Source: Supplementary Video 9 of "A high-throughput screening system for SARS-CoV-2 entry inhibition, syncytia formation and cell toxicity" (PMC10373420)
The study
The authors build a human cervical cancer cell line (SiHa) that can be infected by a vesicular stomatitis virus carrying the SARS-CoV-2 Spike protein and an eGFP reporter, and use it to test natural products for effects on infection, cell fusion (syncytia) and toxicity.

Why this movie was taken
It is one of a set filming cells with each selected compound, here proscillaridin, a cardiac glycoside (about 0.22 µM, by the methods). Virus and compound were mixed for 1 h, put on the cells for 1 h, then replaced with fresh medium. Panels: top left, ACE2-Cerulean (blue, the virus receptor, marks membrane); top right, eGFP (green, reports infection); bottom left, H2B-mCherry (red, nuclei; also used to judge nuclear condensation); bottom right, merge. Confocal, 20X objective, one frame per hour. The clock runs from about 0 to 21 h; filming began 4 h post-infection, so clock zero is presumably about 4 h post-infection. Scale bar 50 µm.

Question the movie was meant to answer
With proscillaridin, do cells become infected and do they fuse into multinucleate cells, and if so, when?

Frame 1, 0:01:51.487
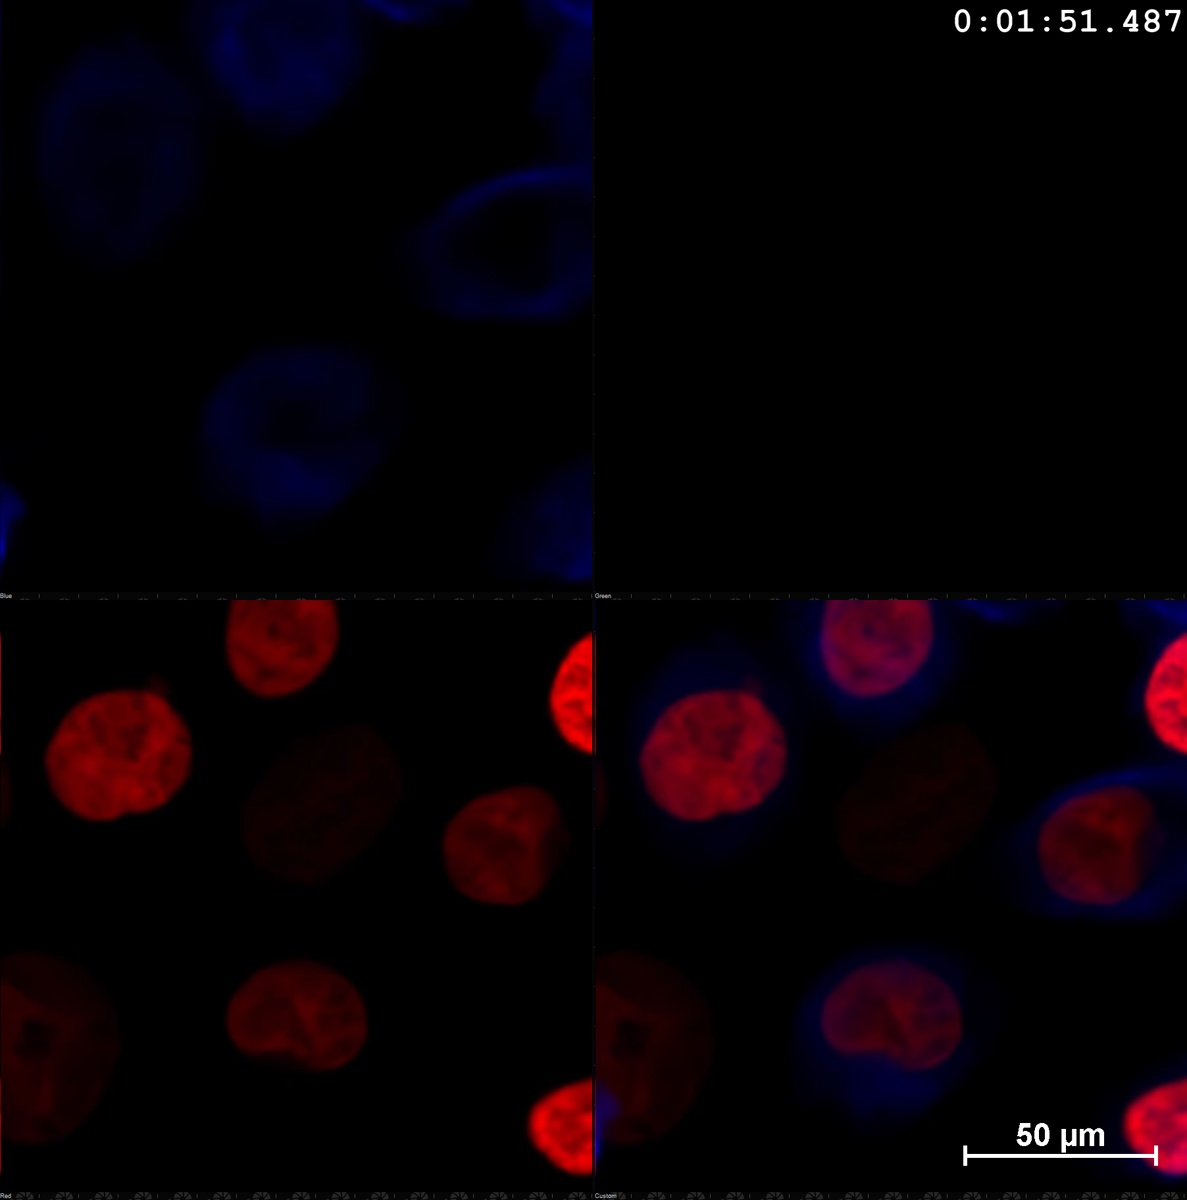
These SiHa cells carry ACE2-Cerulean, the receptor that Spike binds, and H2B-mCherry, which packages into chromatin and marks each nucleus. When Spike engages ACE2, the VSV particle fuses with a cell membrane and releases its RNA genome, and the viral polymerase then transcribes eGFP along with the viral genes. The same cell also makes Spike, and Spike reaching its surface can bind ACE2 on a neighbour and fuse the two cells, gathering their nuclei into one cytoplasm. Proscillaridin inhibits the Na⁺/K⁺-ATPase; in other human cells, the resulting loss of potassium slows protein synthesis, so it could limit viral expression as well as entry, and could harm the host. The drug was washed out before filming, but cardiac glycosides can stay bound to the pump.

At about 4 h post-infection, no cell has detectable eGFP. Virus may still have entered without yet making enough reporter to see. The nuclei are in interphase, with textured, uncondensed chromatin and smooth borders, though one is indented. They lie apart, several within their own ACE2 zone, so there is no sign of fusion. ACE2 rims one cell clearly, is diffuse in others and undetectable around the two faintest nuclei, so susceptibility to entry and fusion probably differs between cells.

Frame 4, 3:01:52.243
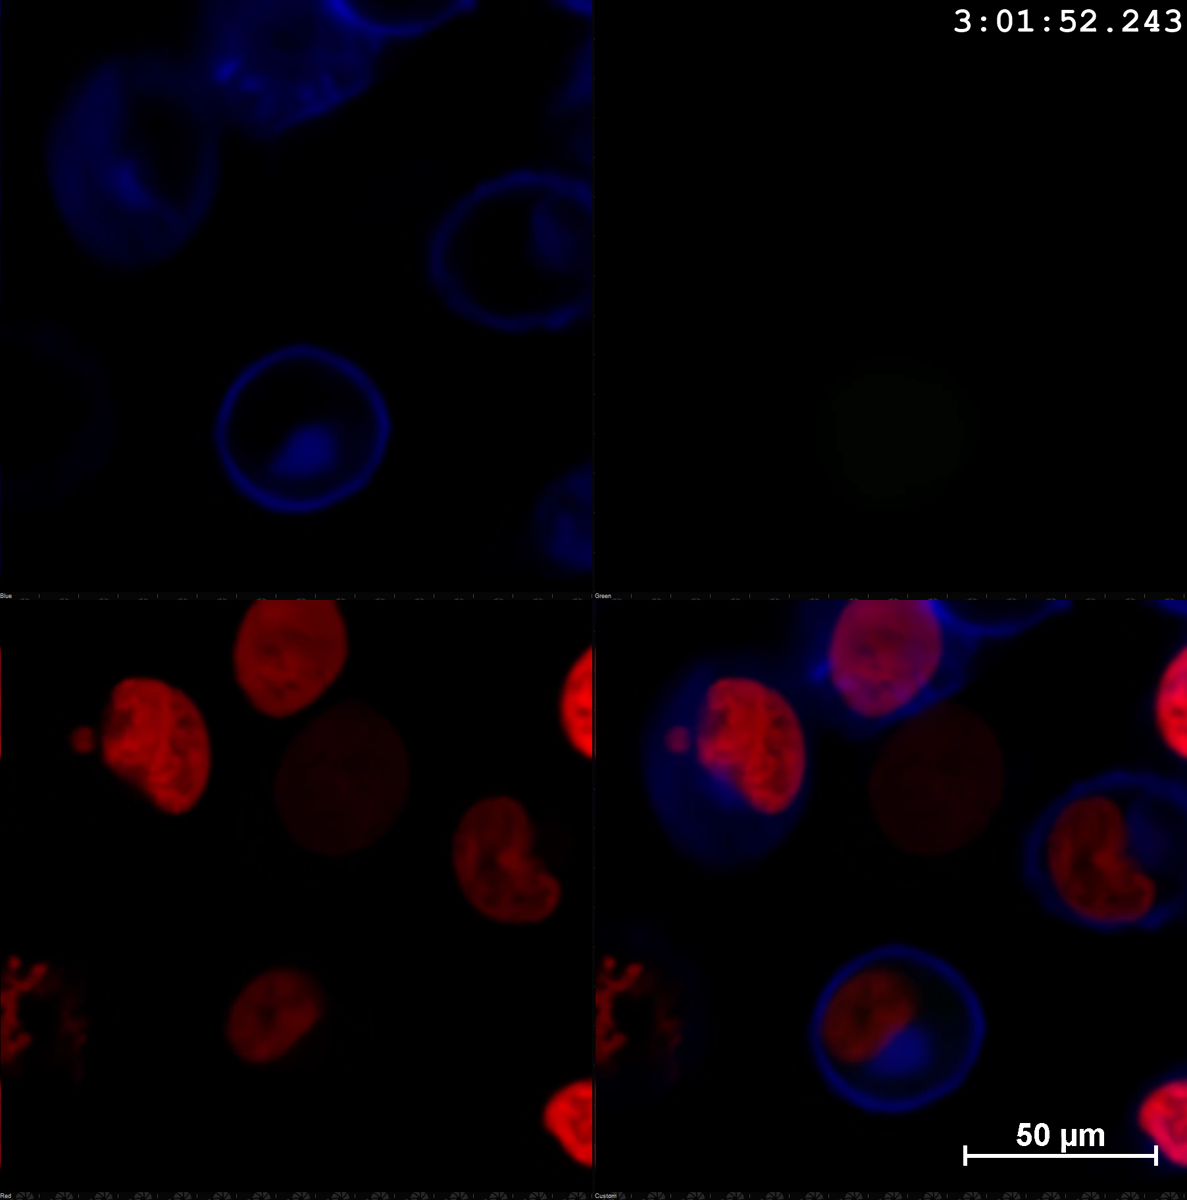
The first infected cell is now probably making viral proteins: very faint eGFP, near the detection limit, fills the lower central cell at about 7 h post-infection. Entry and viral gene expression were therefore not fully blocked there. The same cell's ACE2 has resolved into a sharp circular rim, which suggests rounding. VSV matrix protein causes rounding in other cells, but drug stress or a changed optical section could contribute. ACE2 also collects in a patch beside its nucleus, probably Golgi or endosomes; the right-hand cell has a similar patch in its nuclear indentation.

In the cell at the left edge, chromatin condensed between about 1 and 2 h into separate clumps and threads. This looks more like prometaphase chromosomes than the compact globules of apoptosis, though abnormal condensation remains possible. The small H2B body beside the upper-left nucleus was already present at the start, so it is probably a micronucleus that has shifted as the nucleus turned and reshaped, not new fragmentation. No nuclei have gathered into a shared cytoplasm, so fusion is not evident.

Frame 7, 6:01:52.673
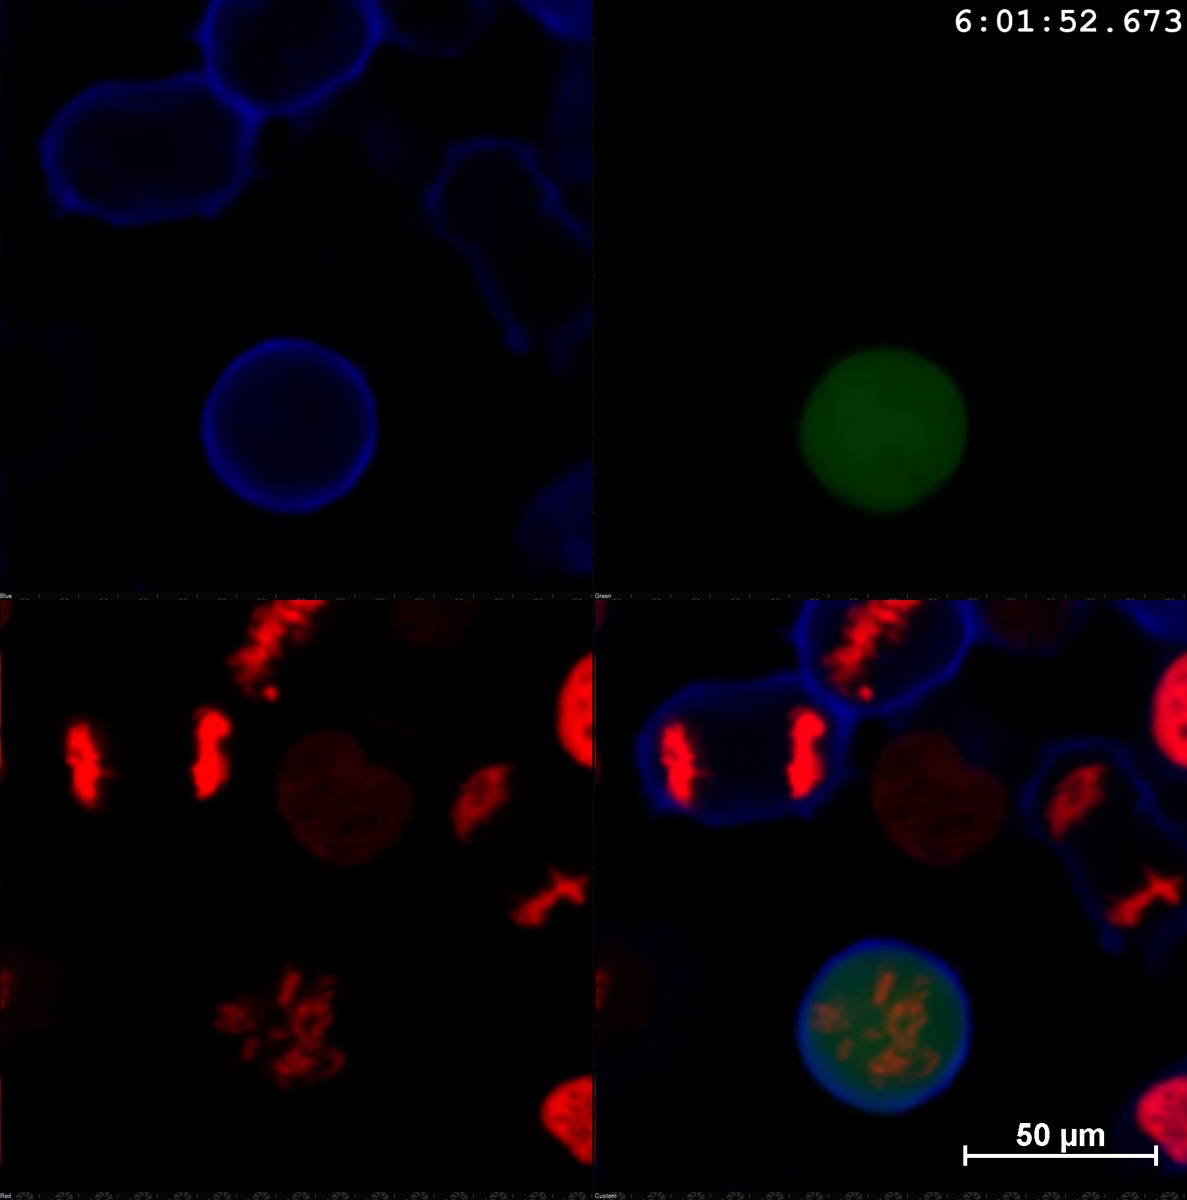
At least four cells are in mitosis, so the drug has not stopped division here. In the upper-left cell, chromosomes condensed, aligned on a plate and separated into two sets within three hours. The right-hand cell also reached anaphase, and its ACE2 outline narrows between the sets, probably the start of cleavage. These paired masses are sister chromosomes, not nuclei gathered by fusion. The top cell condensed within the last hour, and an ACE2 border still separates it from its neighbour.

The infected cell's eGFP rose steadily even as it entered mitosis; VSV's polymerase works in the cytoplasm, without host transcription. Its chromosomes have stayed scattered for about an hour, too short to call an arrest. Its earlier rounding now looks mainly mitotic rather than viral, and its ACE2 patch dispersed as the chromosomes condensed, consistent with mitotic Golgi breakdown. No other cell shows eGFP, and no fusion is visible by about 10 h post-infection.

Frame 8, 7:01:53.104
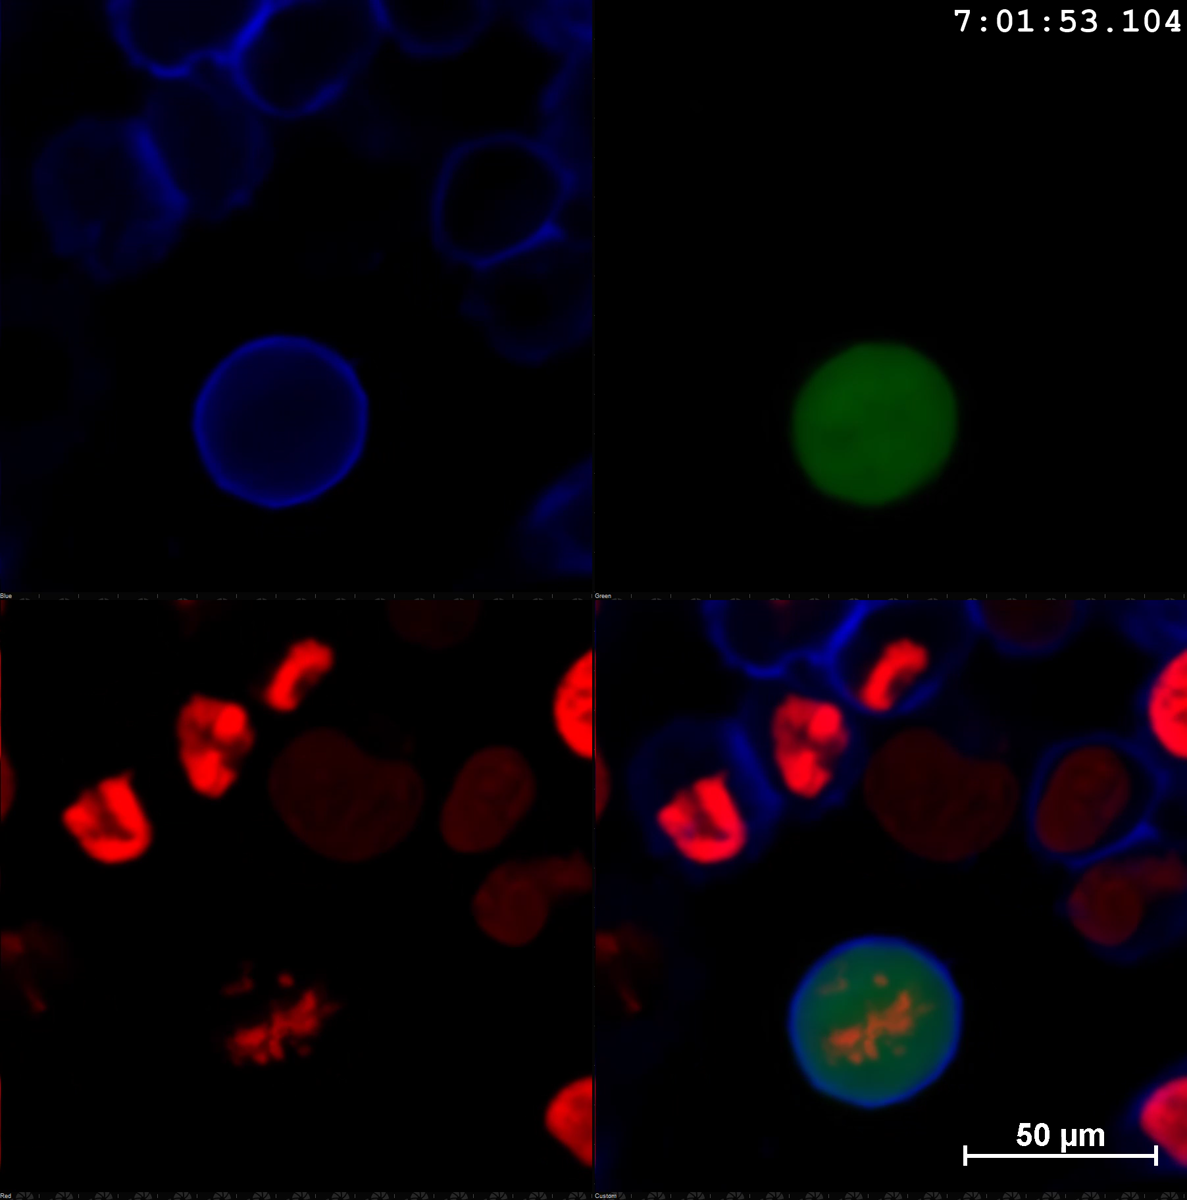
The central uninfected cells are finishing division, while the infected cell is slower. ACE2-lined borders now separate the daughters of the upper-left and right-hand cells, so cytokinesis is well advanced. The right-hand pair's H2B has spread into smoother, dimmer nuclei as chromatin decondensed; the upper-left pair's chromatin is still compact and folded, as in telophase. The top cell's plate has become one narrow, curved set beside a new ACE2 boundary, so it probably divided too, with its sister set largely out of view.

The infected cell's chromosomes have mostly gathered into a ragged plate, but a few remain off it after about two hours. Unattached chromosomes normally delay anaphase through the spindle checkpoint. VSV matrix protein binds Rae1 and slows mitosis in other cells, so infection could contribute. Infection is not needed for delay here, though: the eGFP-negative left-edge cell, partly out of view, has shown condensed chromatin since 2 h. The cardiac glycoside bufalin stalls other human cancer cells in prometaphase with unaligned chromosomes (PMC5862615), so residual drug could slow some cells while others divide. eGFP keeps rising in the infected cell, yet it touches no visible ACE2-bearing neighbour, limiting its chance to fuse.

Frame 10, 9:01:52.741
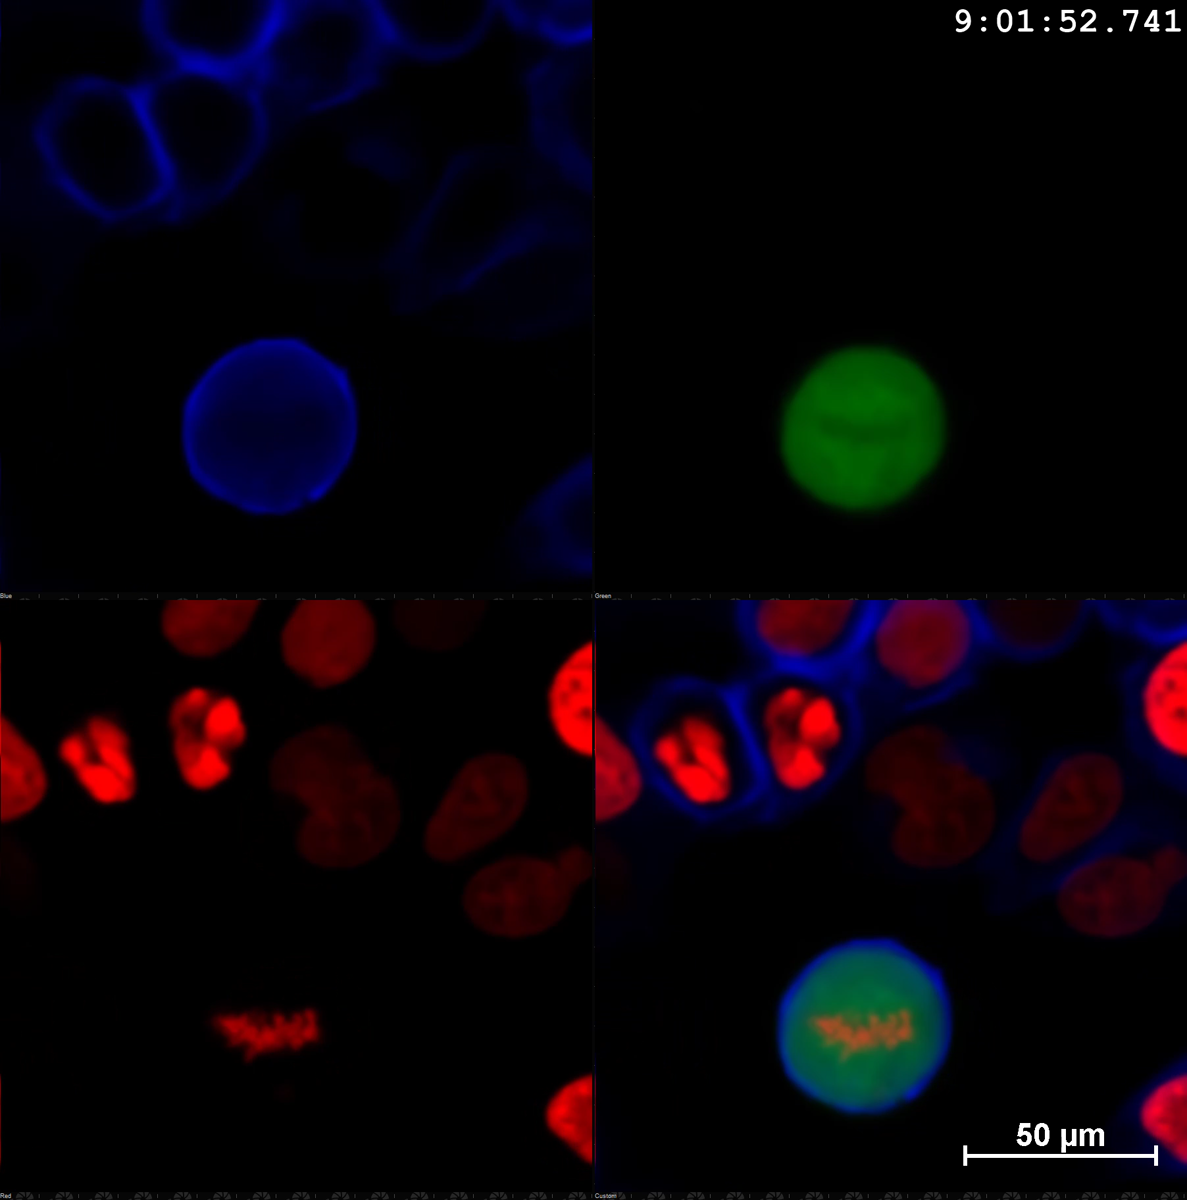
The infected cell has brought nearly all its chromosomes onto a metaphase plate but has not separated them, about 4 h after they condensed. The plate was formed by clock 8 h and persists at 9 h, with a faint H2B speck still off it. An unattached chromosome could be holding the spindle checkpoint on. eGFP still rises modestly and is displaced by the packed chromosomes, leaving a dark band, so viral expression continues through the delay.

The uninfected neighbours confirm that division can finish here. The top cell's two daughters have rounded, decondensed nuclei on either side of an ACE2 border, and the right-hand daughters have spread and flattened. The upper-left daughters are the exception: cytokinesis looks complete, yet their chromatin remains bright, folded and clefted about 3 h after anaphase. That is too long for simple telophase, as I read it earlier; defective nuclear reassembly or drug stress is possible, but there is no fragmentation to indicate apoptosis. No new infection or fusion is visible at about 13 h post-infection.

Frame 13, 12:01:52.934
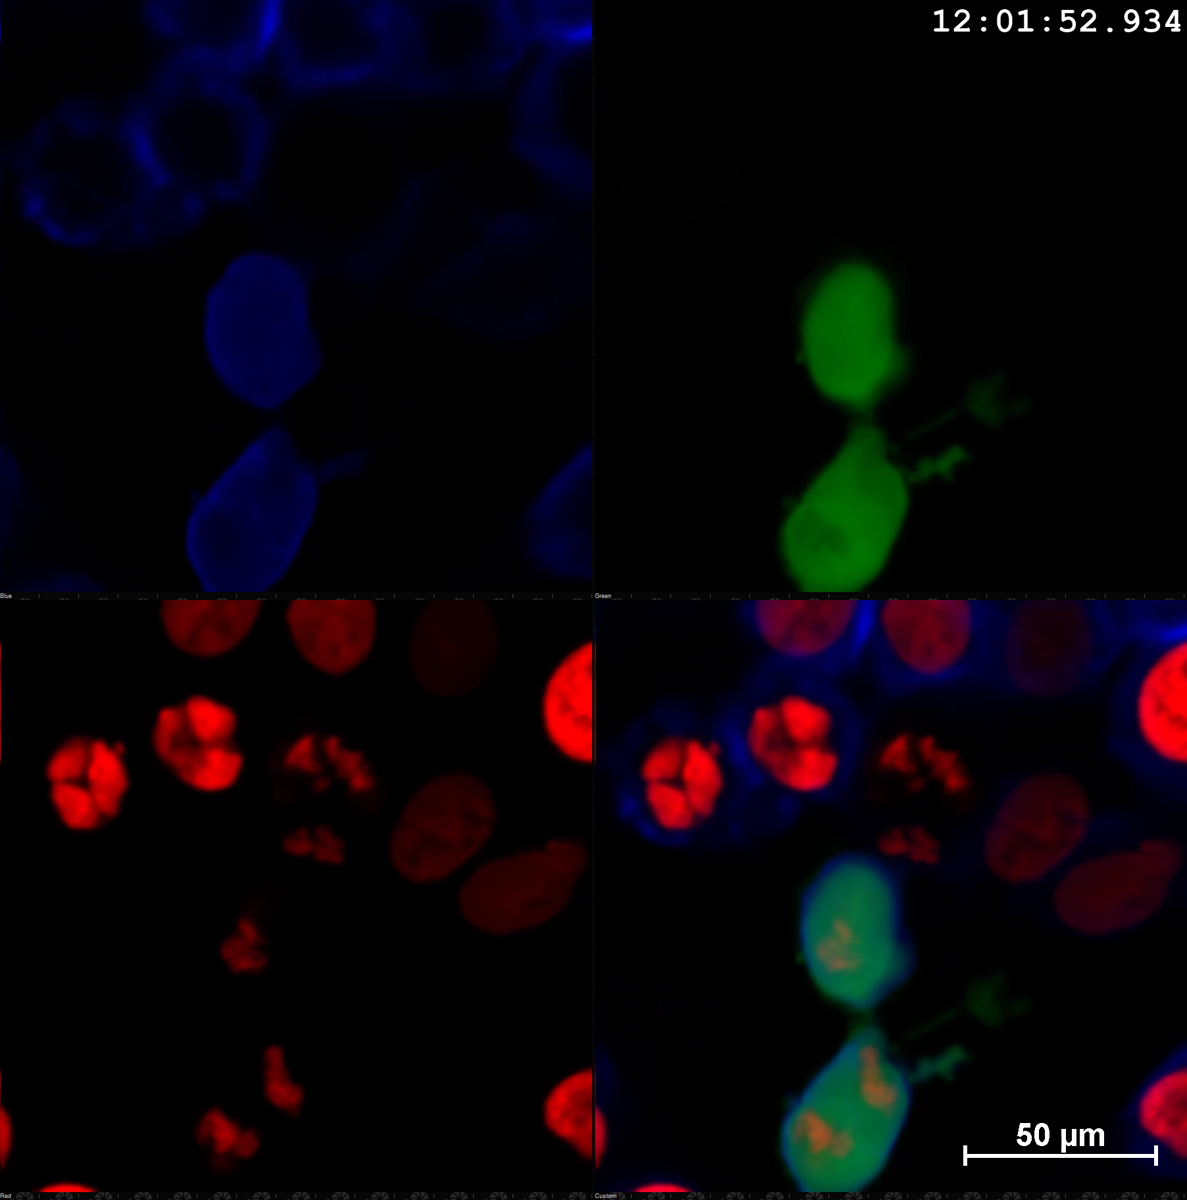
The infected cell finally exits mitosis between clock 11 and 12 h, some 6 to 7 h after its chromosomes condensed. Its plate tilted but stayed intact until then, so the delay was long but not permanent. Division looks abnormal: two eGFP-filled bodies remain joined by a thin neck, with one chromatin mass in the upper and two in the lower. A multipolar spindle with an incomplete third cleavage could explain this, as could chromosome scattering after prolonged metaphase. The extra mass is not evidence of fusion, and the second eGFP-positive body is a daughter, not a new infection. eGFP-filled protrusions beside the lower daughter, one on a thin thread, are probably cortical extensions or cytoplasm being pinched off as it reshaped.

The neighbour with the faint, indented nucleus also entered mitosis by 10 h; two hours later its chromosomes lie in two uneven, clumpy groups, too ragged to read as anaphase sets. Without detectable eGFP, it shows that division still begins in uninfected cells, and that alignment is failing in this one too. The upper-left daughters' nuclei have become rounder but remain bright and deeply lobed about 6 h after anaphase, favouring a lasting nuclear defect over slow telophase. Fusion remains absent at about 16 h post-infection.

